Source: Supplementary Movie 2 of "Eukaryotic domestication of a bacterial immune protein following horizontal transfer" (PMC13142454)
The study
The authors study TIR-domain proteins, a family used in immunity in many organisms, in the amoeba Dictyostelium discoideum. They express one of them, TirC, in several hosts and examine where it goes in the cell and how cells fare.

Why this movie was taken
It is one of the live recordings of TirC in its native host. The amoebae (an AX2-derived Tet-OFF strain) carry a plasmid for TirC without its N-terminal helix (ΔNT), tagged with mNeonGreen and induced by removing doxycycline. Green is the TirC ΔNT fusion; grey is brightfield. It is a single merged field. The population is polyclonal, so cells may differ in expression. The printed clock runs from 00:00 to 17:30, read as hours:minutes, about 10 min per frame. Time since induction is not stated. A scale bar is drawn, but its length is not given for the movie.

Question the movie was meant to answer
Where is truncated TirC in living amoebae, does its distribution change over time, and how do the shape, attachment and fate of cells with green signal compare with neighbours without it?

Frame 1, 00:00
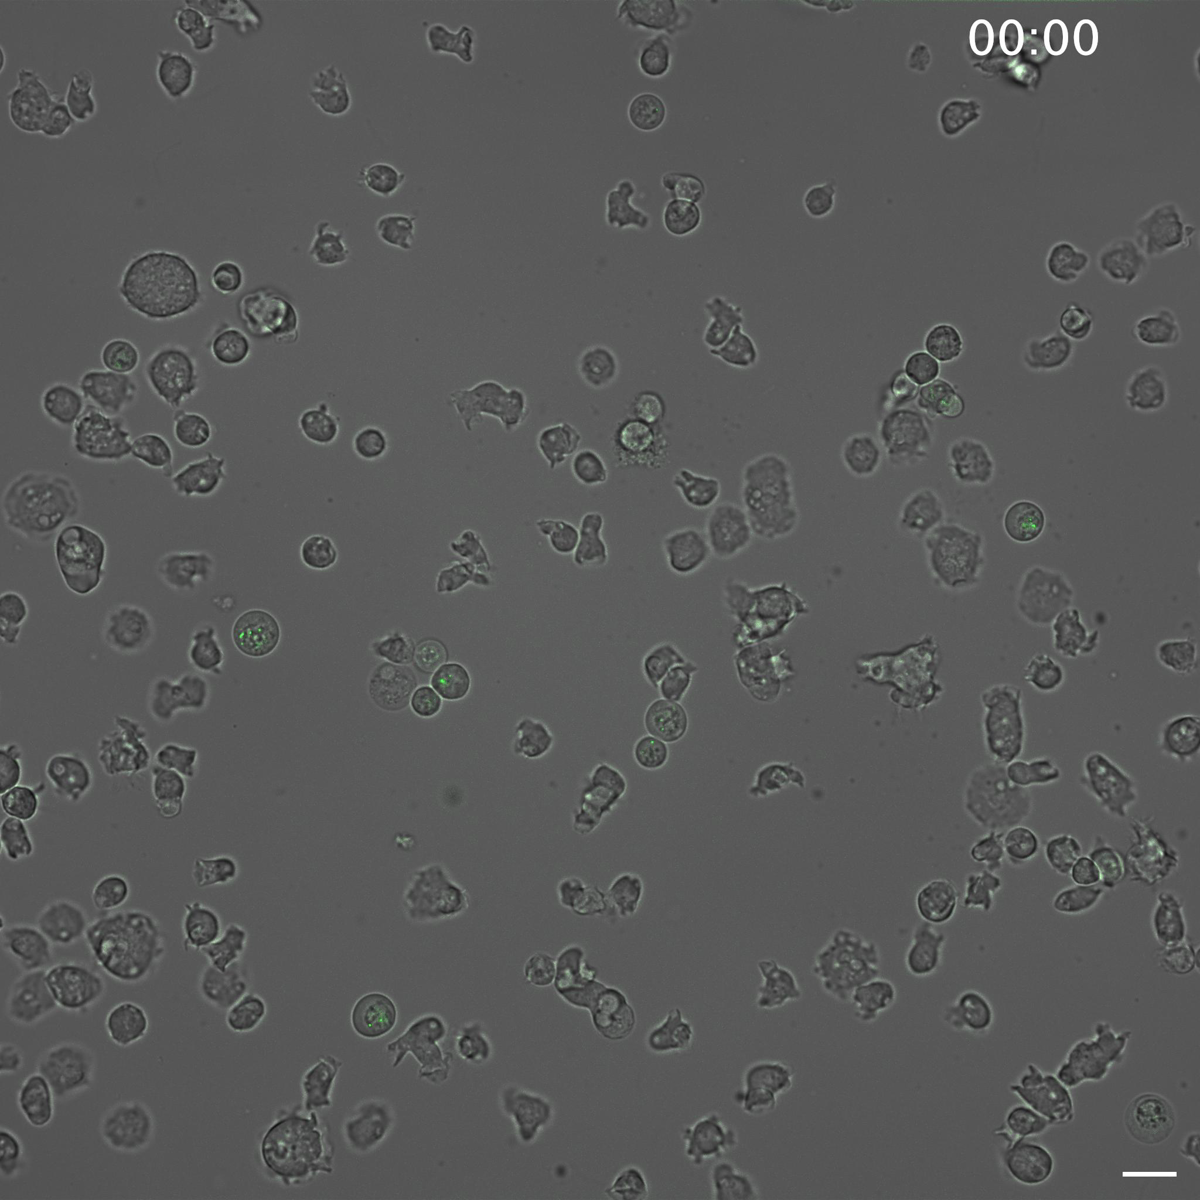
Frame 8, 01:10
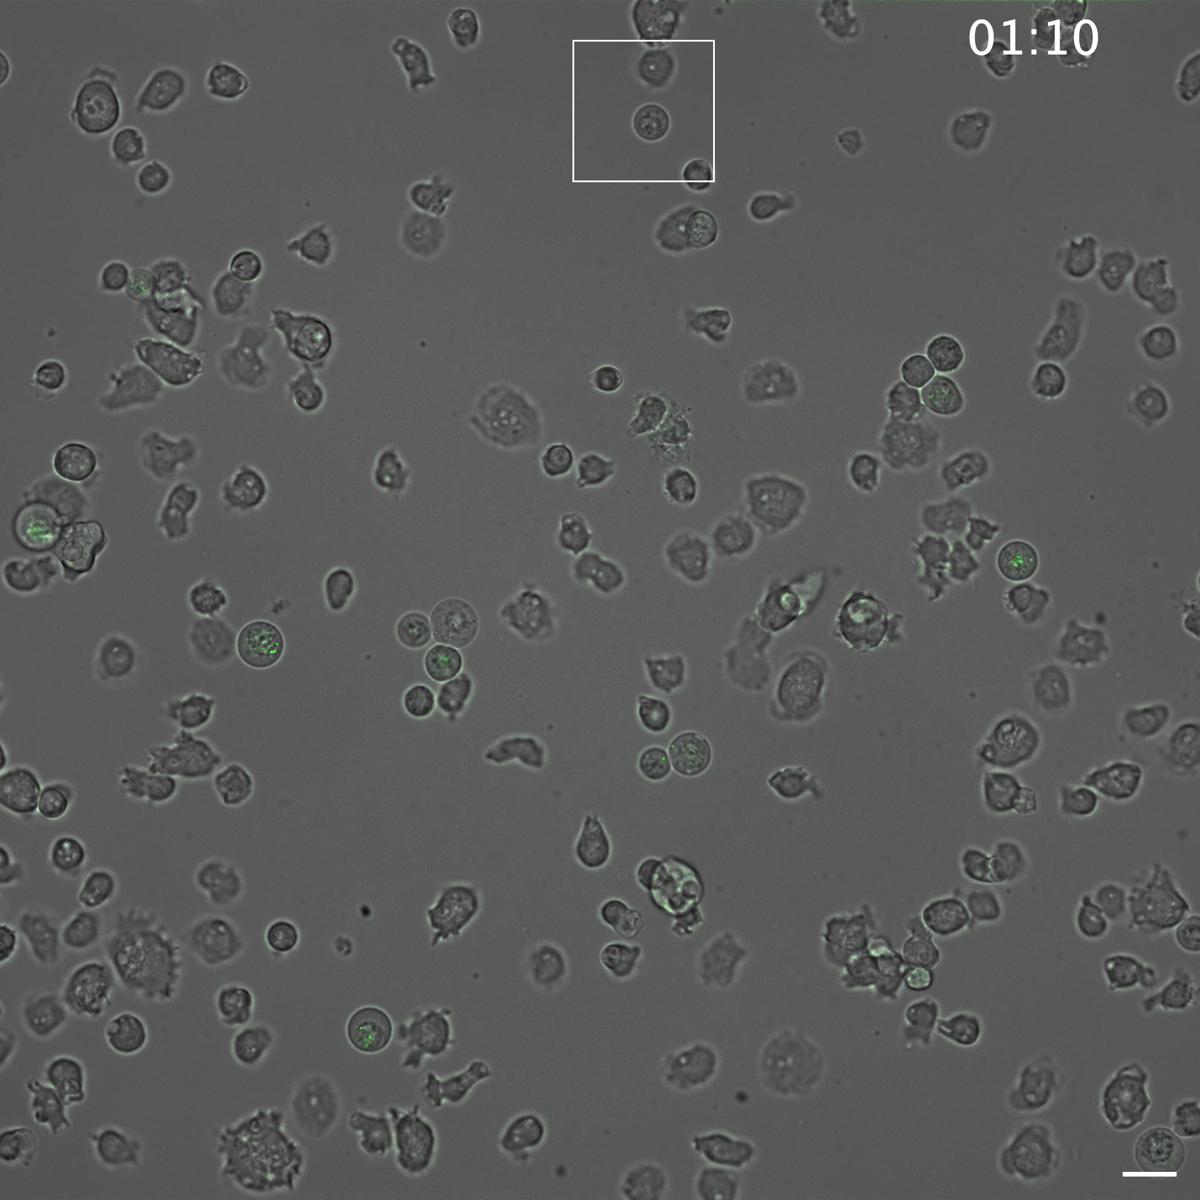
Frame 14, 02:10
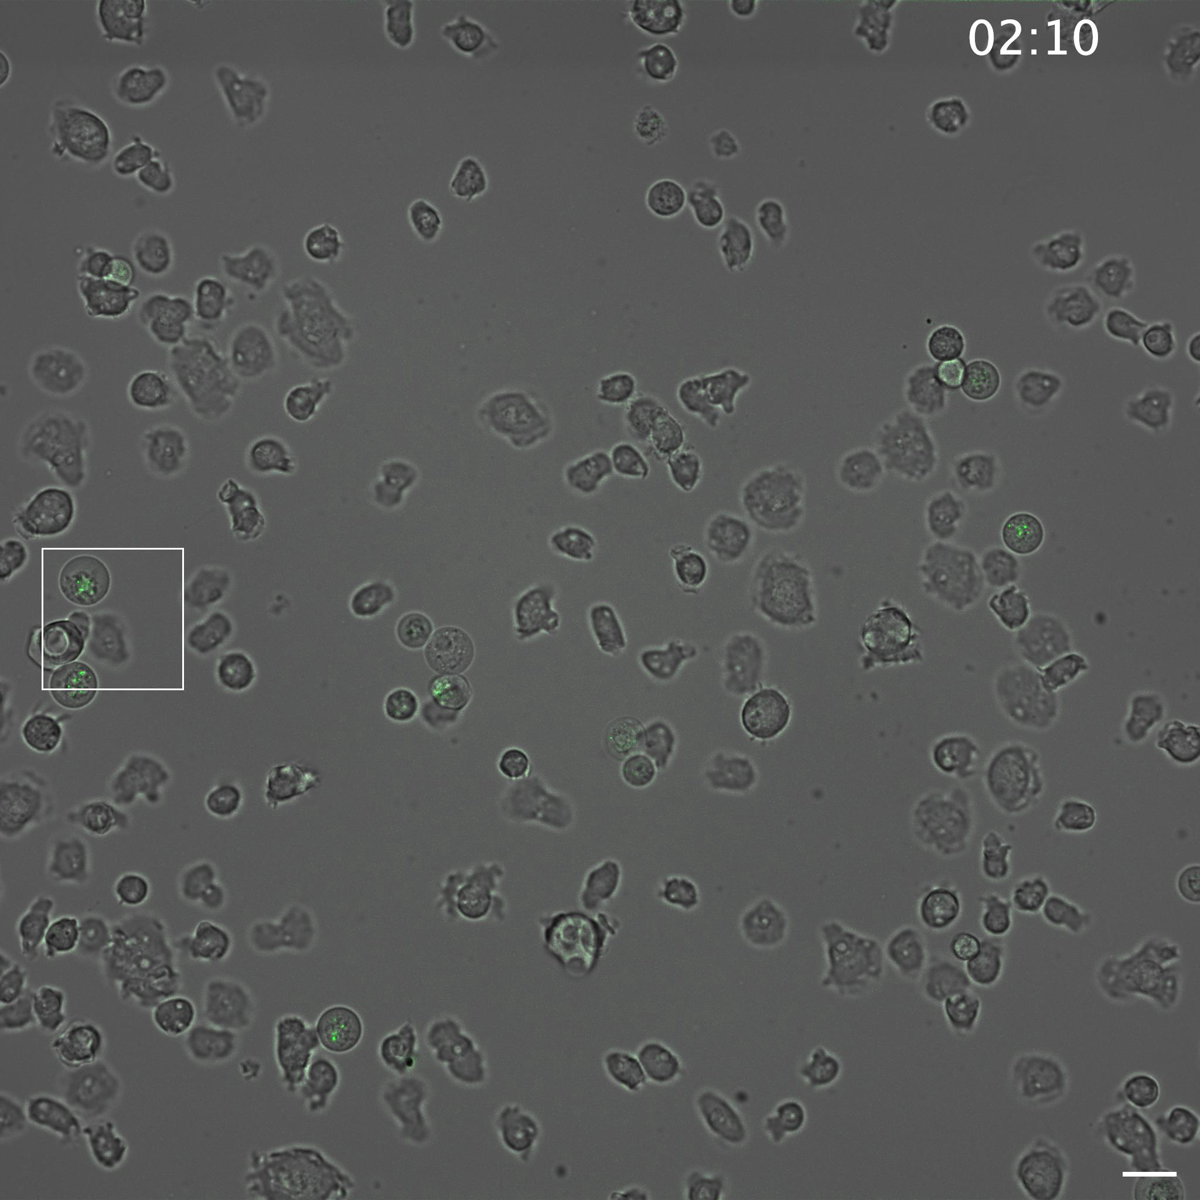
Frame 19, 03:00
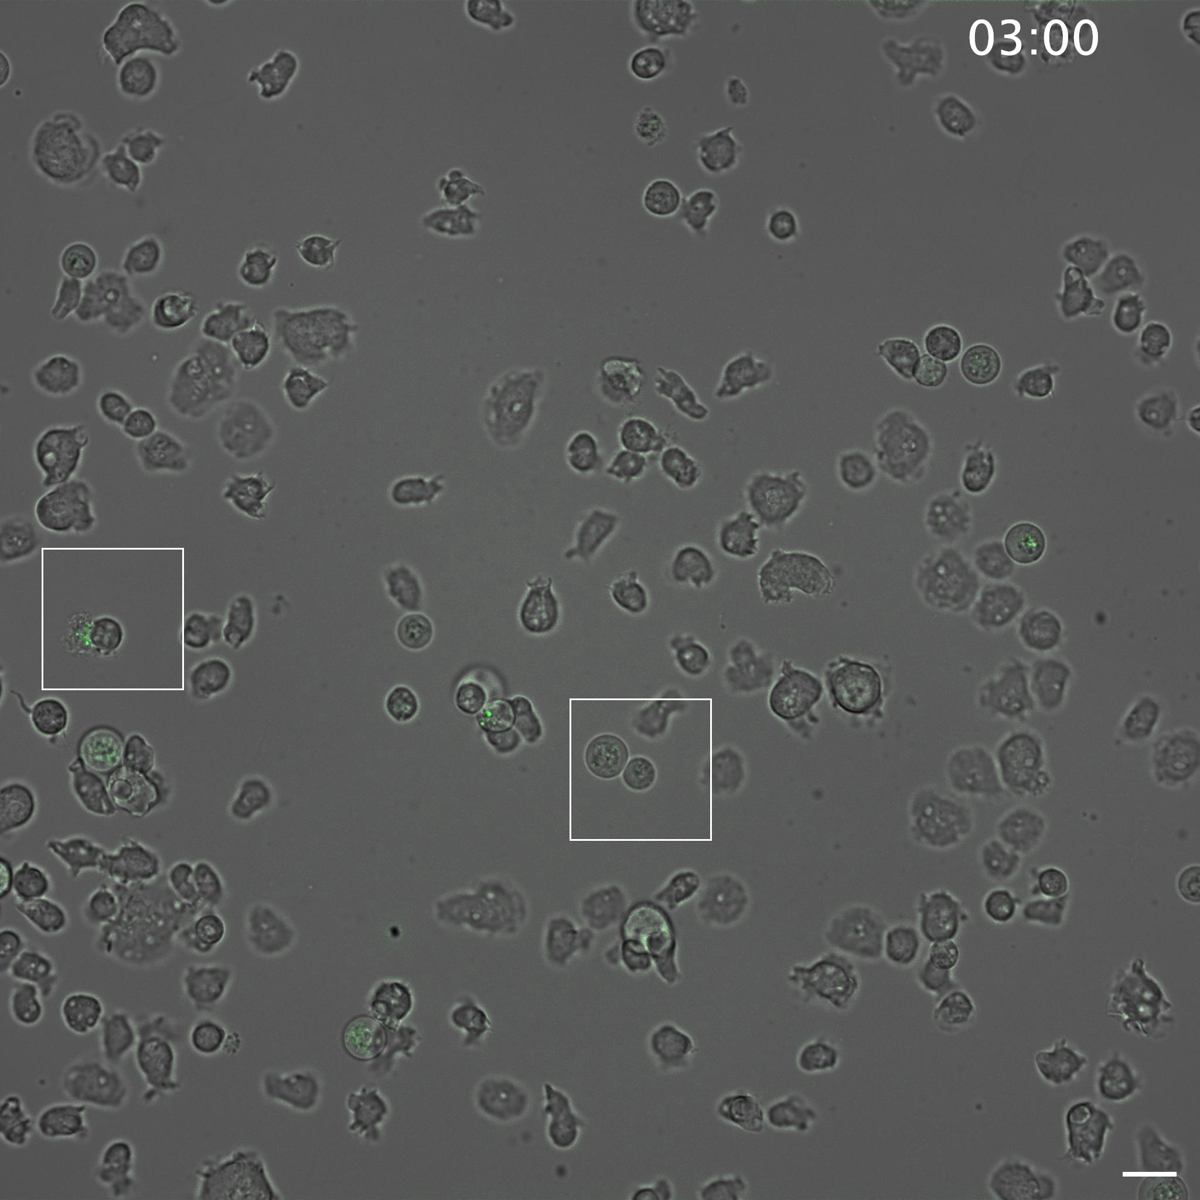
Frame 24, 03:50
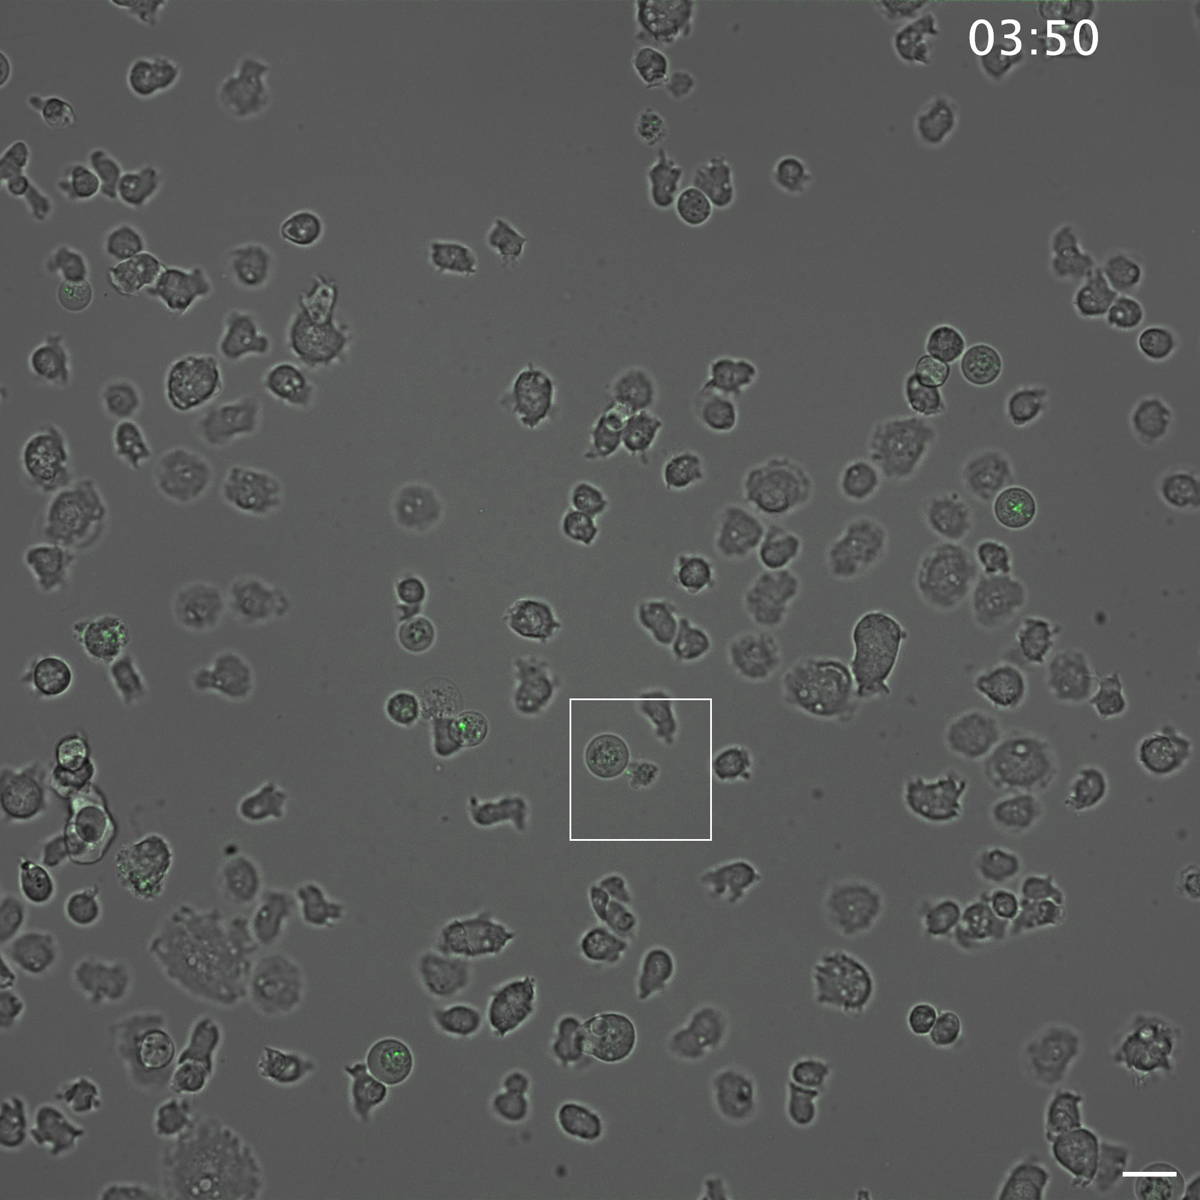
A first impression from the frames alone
One smooth, dark round cell stays in almost the same place for the whole recording, neither crawling, clearly dividing nor rupturing. In the contact sheets a dark round cell holds this position to within about its own diameter from 00:00 to 17:30, while its pale punctate partner stays round and then collapses and nearby amoebae reshuffle constantly. The notes follow it only for some hours. Axenic Dictyostelium normally crawls continually and would be expected to divide about once or more in this time, so this looks like a long-lived arrested state rather than a short pre-death phase. Two kinds of round cell may exist: pale, punctate cells that eventually rupture, and dense, dark cells that persist. It could be a quiescent or dormant cell, a weak expresser arrested below a lethal dose, or a dead but structurally preserved cell. Its fixed position may also mean it is stuck rather than weakly attached.

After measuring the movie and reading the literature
One unlabelled round amoeba stays put, still active
One dark round amoeba with almost no green label stayed nearly in place for 17.5 hours without crawling, dividing or bursting, yet its contents kept rearranging and it sometimes pushed out bumps, so it is probably alive, and nothing measured ties its stillness to the truncated protein.

First, what could not be tested: there is no viability dye, no recovery experiment, no hygromycin-free recording and no untransformed control. Cause is therefore unresolved.

Most amoebae here crawl and change neighbours. One of them does not. The dark round cell near (943,343) is the same cell in all 106 frames, strays at most 20 px from its mean, little more than half its diameter (6), and neither divides nor bursts. It is the only round track longer than 48 frames in the movie (9). A dirt speck barely moves, so stage drift is excluded (36). The observation is confirmed, for one cell.

The cell is not inert. After allowing for shift and rotation, its granule pattern is nearly lost between frames: 0.40 against a floor of 0.31-0.34. The pale partner scores 0.86 and its remains 0.95, so the test detects frozen contents (6, 30). A tail in frame 64 and corners in frames 82 and 87 show that the edge still moves (35), though that is only three frames of 106. Rolling could scramble the granules but would not make protrusions. I infer that it is alive; a dead or stiffened dormant cell fits less well.

Is the truncated protein responsible? Nothing shows that it is, and it cannot be ruled out. Green begins at the 63rd percentile of dark neighbours and falls to the 21st (17), a fifth of the partner's or less. In media-6, which by its length is the full-length TirC movie (14), one cell with zero green excess stays mostly round for about 16 h, but it drifts more than a diameter and has a spiky bout, so the repeat is partial (17, 36, 38). A second dark cell in the main movie rounds up at frames 92-94 and stays round for the last two hours, being displaced when neighbours pass (37). Long rounding without visible toxic protein thus has modest support.

Hygromycin in the imaging medium is a plain possible cause (18), since cycloheximide, another protein-synthesis inhibitor, rounds and stops amoebae (19). Natural heterogeneity, in which slower cells are rounder (28), is another. Neither was tested.

The proposed two kinds of round cell are only partly borne out. All ten frozen-texture tracks carried some green, but they are not ten separate cells, and 11 of 29 other tracks were as green (34). Green does not separate them.

The paper's Fig. 5, Fig. S17 and movie legend treat rounding and lysis of green cells, and the box marks the lysing partner (13, 14, 23-25). I found no mention of this cell. What remains new is one cell rounded for 17.5 h with active contents: a lead of low interest, not a state.

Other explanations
1) Hygromycin-sensitive cell (about 25%; a possible cause within the best explanation, untested): 25 ug/mL hygromycin in the imaging medium, polyclonal cells (18); cycloheximide, another protein-synthesis block, rounds and stops these amoebae (19). Whether this cell lacked the plasmid is unknown. 2) Sub-lethal TirC dNT arrest (about 25%): for, the paper links rounding to TirC dNT (12, 13), fewer than 1.2% of cells score green (23), and this cell's green was highest at the start (17); against, green at the 21st percentile later, and a partly similar unlabelled cell in media-6. 3) Dead, preserved cell (about 8%): for, slow shrinkage and no crawling; against, granule turnover and protrusions; the same test finds frozen cells at 0.85-0.96 (34). 4) Dormancy with stiffened cytoplasm (about 5%): predicts lower particle mobility (31), not seen. 5) Different cells in turn, drift or repeated frames (below 2%): excluded (1, 4, 36). 6) Mitotic rounding: lasts minutes (established knowledge), excluded by duration.

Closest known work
PMC13142454 (opened): rounding, detachment and delayed lysis of green TirC dNT cells; same shape, differs in label, lysis and duration. PMC3207821 (passages opened): nearest for natural variation; vegetative Dictyostelium motion is highly heterogeneous and slow cells are rounder and deform less; tracks shown are about 50 min, no 17 h rounding. PMC1368985 (passages opened): cycloheximide rounds and stops amoebae; drug-treated populations. PMC8635511 (passages opened): azide rounds all cells within 1 h. PMC4850707 (passages opened): energy depletion lowers particle mobility in Dictyostelium; unlike this cell. PMC6251973 (search opening only): variable cell-cycle length. Left as new: one undisturbed cell rounded for 17.5 h with turning-over contents.

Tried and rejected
Cell replacement, drift, repeated frames (1, 4, 36). Growing dark granules, suggested by eye: dark fraction 0.083, 0.068, 0.063, 0.067, 0.078, no trend (22). Frozen granules (6, 30). Green as a clean marker of the two kinds of round cell: all 10 tracks with texture correlation above 0.75 had green of at least 1.07, but at least two of those 10 are the same partner cell, and 11 of the other 29 tracks also had green above 1.07; Spearman 0.39, p=0.014 over non-independent tracks (34). So green does not separate the kinds. My first reading that the second dark cell left its spot by resuming movement was wrong: it was displaced while round (37). A first persistence count failed on an index error and was rerun (30, 34). Searches for dormant, immobile or non-dividing Dictyostelium subpopulations found no direct match (15, 16, 26, 33); titles and abstracts only.

